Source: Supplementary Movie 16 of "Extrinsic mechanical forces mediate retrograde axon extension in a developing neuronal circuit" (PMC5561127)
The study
The authors film living zebrafish embryos between the 12- and 24-somite stages, while the olfactory placodes, two groups of neurons beside the brain, take shape and form their first axons. They ask how the cells move and what role mechanical forces may play.

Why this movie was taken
Nuclear shape can be used as a readout of mechanical stress on a cell, so the authors followed nuclei in the placode over time. The embryo appears to be an untreated ngn1:gfp embryo injected with H2B-RFP mRNA: GFP (green) marks early-born placode neurons, as well as some brain cells; H2B-RFP (magenta) marks all nuclei. Confocal or multiphoton live imaging, dorsal view, one panel, 10 min between frames; the printed clock reads 200 min at the end. A title card comes first. The dashed white line is probably the brain surface, as in the paper's figures. The meaning of the dot and green arrow is not stated in the material available. A scale bar is drawn; its length is probably 10 µm (as in the related figure), but this is not certain.

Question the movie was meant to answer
Do the shape and position of nuclei in the placode change over time, and if so, are the two related?

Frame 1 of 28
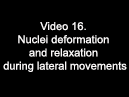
The zebrafish olfactory placode gathers beside the brain as a compact cluster of neurons. In this ngn1:gfp embryo, GFP marks the early-born placode neurons and some brain cells, while H2B-RFP binds into chromatin and so outlines every nucleus. As known from other work, placode neurons lay down their first axons toward the brain while the cluster is still assembling. A cell body that moves away from an anchored axon tip can leave the axon trailing behind it, so cell movement and axon growth may be linked.

The nucleus is usually the largest and stiffest organelle, coupled to the cytoskeleton through its envelope and supported by lamins and chromatin. Squeezing by neighbours, pulling along the cell or the cell's own actomyosin can all elongate it, and it can round up when the load falls. Nuclear shape is therefore a useful but indirect stress gauge: elongation alone cannot separate pushing from pulling, and a tilted or dividing nucleus can also look stretched.

No cells are visible yet, so the placode's starting state is unknown. The title card states the authors' reading, that nuclei deform and relax during lateral movements, away from the midline. The coming frames must show whether shape changes track position.

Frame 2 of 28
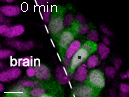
At the starting point, mechanical stress may already be uneven across the placode. The dotted neuron, probably the one the authors follow, has a nucleus about twice as long as wide, tapering toward the brain surface, where its GFP-filled cytoplasm narrows. GFP diffuses into nuclei, so those of ngn1-expressing cells carry both labels. A GFP-negative neighbour on its medial side is stretched nearly in parallel, so the elongation is not unique to GFP-positive cells. Several more lateral nuclei are rounder, although other medial GFP-positive nuclei are only mildly oval.

Parallel elongation could come from crowding by neighbours or from tension along cells attached near the brain; one time point cannot separate these. Brain nuclei are also long, roughly across the brain surface, as expected in a neuroepithelium of slender, packed cells, so an elongated nucleus need not mean an unusual load. The test is whether the dotted nucleus rounds up as it moves.

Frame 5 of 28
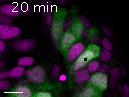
The dotted neuron begins to move away from the brain while its nucleus stays stretched. It shifts laterally by about 3 µm in 20 min if the scale bar is 10 µm, more than its immediate neighbours, while a nearby brain nucleus barely moves, so general drift explains little of this. The nucleus also turns slightly toward the mediolateral axis. Its lateral end advances more than its tapered medial end, as if the rear were lagging, so it is at least as elongated as before. This fits tension along a cell still held near the brain, but squeezing between the flanking nuclei would look similar.

The GFP-negative medial neighbour moves less and becomes somewhat fuller, while the most anterior-medial GFP-positive nucleus narrows along the brain surface; either could partly reflect a new optical section. Deformation is therefore local and differs in direction from cell to cell. A compact, very bright H2B-RFP body between brain and placode is probably condensed chromatin from a dying cell. Rounding of the dotted nucleus has not started.

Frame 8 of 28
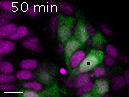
The placode slides posteriorly past the brain while the dotted neuron's nucleus begins to relax. If the bar is 10 µm, the GFP-negative neighbour and the GFP-positive nucleus anterior to it move about 4 µm posteriorly in 30 min and the dotted nucleus about 2.5 µm, against no more than about 1.5 µm for nearby brain nuclei. In other work anterior placode cells converge toward the placode's centre before moving laterally (PMC11666240), and this shift fits that.

The dotted nucleus goes from about 2.5 times as long as wide to 1.9 at 30 min, back to 2.1 at 40 min, and 1.8 at 50 min. Its thin medial end has drawn in, suggesting a lower load on that side, although a tilting nucleus could look similar. It shifts laterally by only about 2 µm, little more than nearby brain nuclei, so this relaxation comes with little clear movement away from the brain.

Other nuclei also change reversibly. The GFP-positive nucleus anterior to the neighbour is drawn out at 30 and 40 min, then fuller at 50 min, while the neighbour narrows at 30 min and refills. Load may therefore rise and fall over tens of minutes, cell by cell, though changes of optical section could contribute. The bright H2B-RFP body becomes irregular at 30 min with a small fragment beside it, supporting a dying cell.

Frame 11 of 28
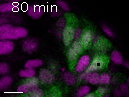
The dotted neuron resumes its lateral movement, and its nucleus is drawn out again at the brain-facing end. It advances about 5 µm in 30 min if the bar is 10 µm, at a fairly steady pace. The GFP-negative neighbour moves only about half as far and the large anterior brain nucleus hardly at all, so the neuron is outpacing the tissue around it.

Its nucleus is a smooth oval at 60 min, about 1.8 times as long as wide; by 70 min it tapers medially and reaches about 2. At 80 min a broad lateral part and a thin tail lie between its neighbours, but H2B-RFP and GFP are both dimmer there, so the cell has partly left the plane and the 70 min taper is the safer evidence. The earlier relaxation was therefore temporary. A cell body moving away while its medial side lags, or is held, would produce this teardrop; passage through a tight gap would too, and another nucleus just out of focus may add to the tail.

Two GFP-positive nuclei nearer the brain also lengthen, suggesting load is shared among medial cells. The condensed H2B-RFP body, still bright at 70 min, is nearly gone at 80 min, either cleared or out of plane.

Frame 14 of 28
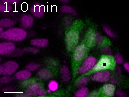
The dotted neuron keeps moving away from the brain and now trails a thin, GFP-filled process with almost no H2B-RFP, probably its growing axon. The cell body advances about 3 µm in 30 min if the bar is 10 µm, at a steady pace. Its GFP-negative neighbour moves as far while the large brain nuclei barely shift, so this part of the placode is now moving together.

The nucleus stays teardrop-shaped: it is longest at 90 min, about 12 µm and twice as long as wide, with its medial tip reaching into the neck of the process, then shortens to about 10 µm by 100–110 min as the neck thins to cytoplasm alone. A process held medially could pull on the nucleus, but its far end merges with GFP at the brain border and cannot be followed, and squeezing between flanking nuclei remains possible. The neighbour also develops a medial tail, whereas a GFP-positive nucleus nearer the brain becomes rounder by 100 min, then partly lengthens again.

A very bright H2B-RFP sphere with a fragment appears at 110 min. At almost 5 µm across, against about 3 µm for the earlier body, it is more likely another dying cell than the same one back in plane, though a different section through one body could also look larger.

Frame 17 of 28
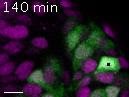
The dotted neuron's nucleus relaxes again as its lateral movement slows. The cell advances only about 2 µm in 30 min if the bar is 10 µm, yet the large brain nuclei still barely shift. Its teardrop taper persists at 120 min, then the nucleus broadens medially into a compact wedge by 130–140 min; H2B-RFP alone shows it shortening from about 10 to 9 µm at constant width, so it is still about 1.5 times as long as wide. The process dwindles to a short stub, but a faint GFP thread still follows the same course toward the brain at 140 min, so it is leaving the plane rather than retracting.

The GFP-negative neighbour loses its medial tail and becomes nearly round, and a GFP-positive nucleus nearer the brain also fills out. Relaxation shared by several medial cells suggests less pulling or crowding there, though tilting could contribute.

The condensed H2B-RFP body sits in a dark pocket at 130 min, curving the GFP-positive cell beside it and bending its nucleus into a crescent; such direct indentation is compression, not pulling. By 140 min the body is gone or out of plane, and that nucleus becomes wedge-shaped.

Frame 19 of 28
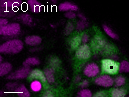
The dotted neuron's nucleus keeps relaxing as the cell edges laterally: its wedge fills out from about 1.5 to 1.3 times as long as wide, the roundest it has been. The medial stub fades at 150 min and is only a corner by 160 min, but a faint GFP thread still runs from that corner toward the brain, so the process persists while the nucleus loses its medial taper. The cell shifts about 1.5 µm laterally and as far posteriorly if the bar is 10 µm. The GFP-negative neighbour and the nucleus posterior to the dotted cell share the posterior shift, but move less laterally. The neighbour tilts and lengthens slightly, then is round again. Brain nuclei now shift about 3 µm medially, so the gap to the placode widens without the nuclei beside it being stretched. Pull on the dotted nucleus has probably eased, or crowding has.

The condensed H2B-RFP body returns with fragments at 150 min and by 160 min lies 5–6 µm away, again bending the nucleus of the GFP-positive cell nearer the brain into a crescent. That fits external compression, or engulfment by this cell. Its speed hints at transport by a phagocyte.

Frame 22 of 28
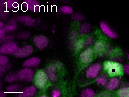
The dotted neuron is settling laterally with no lasting renewed stretch of its nucleus. It hardly moves outward until 180 min, then gains about 1 µm, and drifts posteriorly about 1.5 µm if the bar is 10 µm. Its nucleus, read from H2B-RFP alone, stays only about 1.1–1.3 times as long as wide, without the earlier medial tail.

A thin, straight GFP-filled process is sharp again at 170 min and joins the cell's medial-posterior corner, running medially toward the brain, so it is this cell's process and probably its axon. Later only its middle stretch is in plane. A relaxed nucleus can therefore coexist with the process. Brain nuclei that had shifted medially are back by 180 min, so that excursion was transient.

At 180 min a small nucleus with coarse, bright chromatin appears wedged between the dotted cell, the GFP-negative neighbour and the nucleus posterior to them. At that moment the round neighbour becomes an oblique oval and the dotted cell's corner is blunted. Local crowding would explain both, although the newcomer may partly have entered the plane from another depth.

The condensed H2B-RFP body leaves the GFP-positive cell nearer the brain by 170 min. That cell's crescent nucleus becomes a wedge, then a full oval by 180 min. This quick recovery supports reversible indentation and argues against engulfment by that cell. The body shrinks by 190 min, through breakdown or a changed plane.

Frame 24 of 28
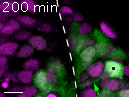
The dotted neuron has come to rest laterally, with its nucleus the roundest of the movie at 200 min, about 1.1 times as long as wide. Its medial edge draws in by about 1 µm if the bar is 10 µm, while its lateral edge holds, so the cell becomes slightly more compact rather than advancing. The authors' arrow points to the GFP-filled process, consistent with its being this cell's axon. Only a short piece is now in plane, but faint GFP runs from it toward the cell's medial side. An axon can therefore probably persist without its soma's nucleus being visibly drawn out.

The GFP-negative neighbour fills out from an oblique oval as the small coarse nucleus beside it all but vanishes from the plane, so its lengthening was again temporary and probably owed something to crowding.

The dashed line, probably the brain surface, puts the posterior-medial GFP-positive group on the brain side; their nuclear shapes should not count as placode behaviour. Two condensed H2B-RFP bodies now appear far apart at once, so more than one such body exists, and the earlier reappearances need not trace one travelling corpse.

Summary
The olfactory placode assembles beside the brain while its neurons move laterally and their first axons form. H2B-RFP-labelled nuclei serve as indirect gauges of the load on each cell. The dotted ngn1:gfp neuron moves about 18 µm laterally and 6 µm posteriorly by 200 min (if the bar is 10 µm). Its medial neighbours move about 11 µm laterally and 8–10 µm posteriorly between 20 and 200 min, while a brain nucleus level with them shifts only about 4 µm laterally between 20 and 90 min. The neuron therefore combines collective displacement, probably including the known convergence of anterior cells toward the placode centre (PMC11666240), with its own lateral advance.

Its nucleus starts about twice as long as wide, reaches 2.5 at 20 min, relaxes to 1.8 by 50–60 min, then is drawn into a teardrop of about 2 at 70–90 min during steady movement. A thin GFP-filled process, probably its axon, trails medially by 90–110 min. As movement slows, the nucleus falls to 1.5 from 130 min and 1.1–1.3 at 160–200 min, while the process is still visible. A cell body moving away from a medially held process would explain this, as would squeezing between neighbours followed by release; the movie does not show the axon tip or measure force. The authors' supplementary text reports that cell bodies still move laterally after their axons are cut, so movement itself does not need that attachment.

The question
The movie answers partly. Nuclear shape and position both change, and in the dotted neuron they are clearly related: the more lateral the cell, the rounder its nucleus (rank correlation about −0.86 over 21 time points, which are not independent). The relation is not a simple gradient, because the nucleus relaxed around 50 min with little lateral movement and then stretched again. The GFP-negative neighbour also goes from elongated to fuller, but fluctuates; some medial nuclei are only mildly oval. In a companion movie of the study, a marked nucleus likewise goes from about 1.6 times as long as wide near the brain to nearly round laterally, again with fluctuations. A few followed cells in one plane, with tilt uncorrected, cannot establish a placode-wide rule or separate pulling from compression.

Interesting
1. Nuclear load may come in episodes. The dotted nucleus stretches, relaxes and stretches again over tens of minutes, perhaps through actomyosin pulses or passage through gaps. Confidence is moderate, because tilt could mimic this. Test: 3D nuclear segmentation at 1–2 min intervals with a myosin reporter, and nuclear shape measured before and after cutting the process.

2. GFP-negative cells share the deformation. The medial neighbour elongates, travels laterally and rounds with the neuron, so load may pass between cells regardless of ngn1:gfp expression. Its late lengthening at 180 min coincides with another nucleus wedged against it, which points to crowding. I am fairly sure of the shape changes, less of the cause. Test: ablate the dotted neuron and measure its neighbour, with membrane labelling to show contacts.

3. Condensed chromatin bodies, probably dying cells, press on living nuclei. One bends a GFP-positive nucleus, probably a brain cell's, into a crescent at 130 min and again at 160 min; the nucleus is a wedge by 140 min and an oval by 180 min. The indentation is clear; the repeat suggests nuclei deform reversibly within about 10–20 min. Test: death and phagocyte reporters, and lamin A perturbation to see if recovery changes.

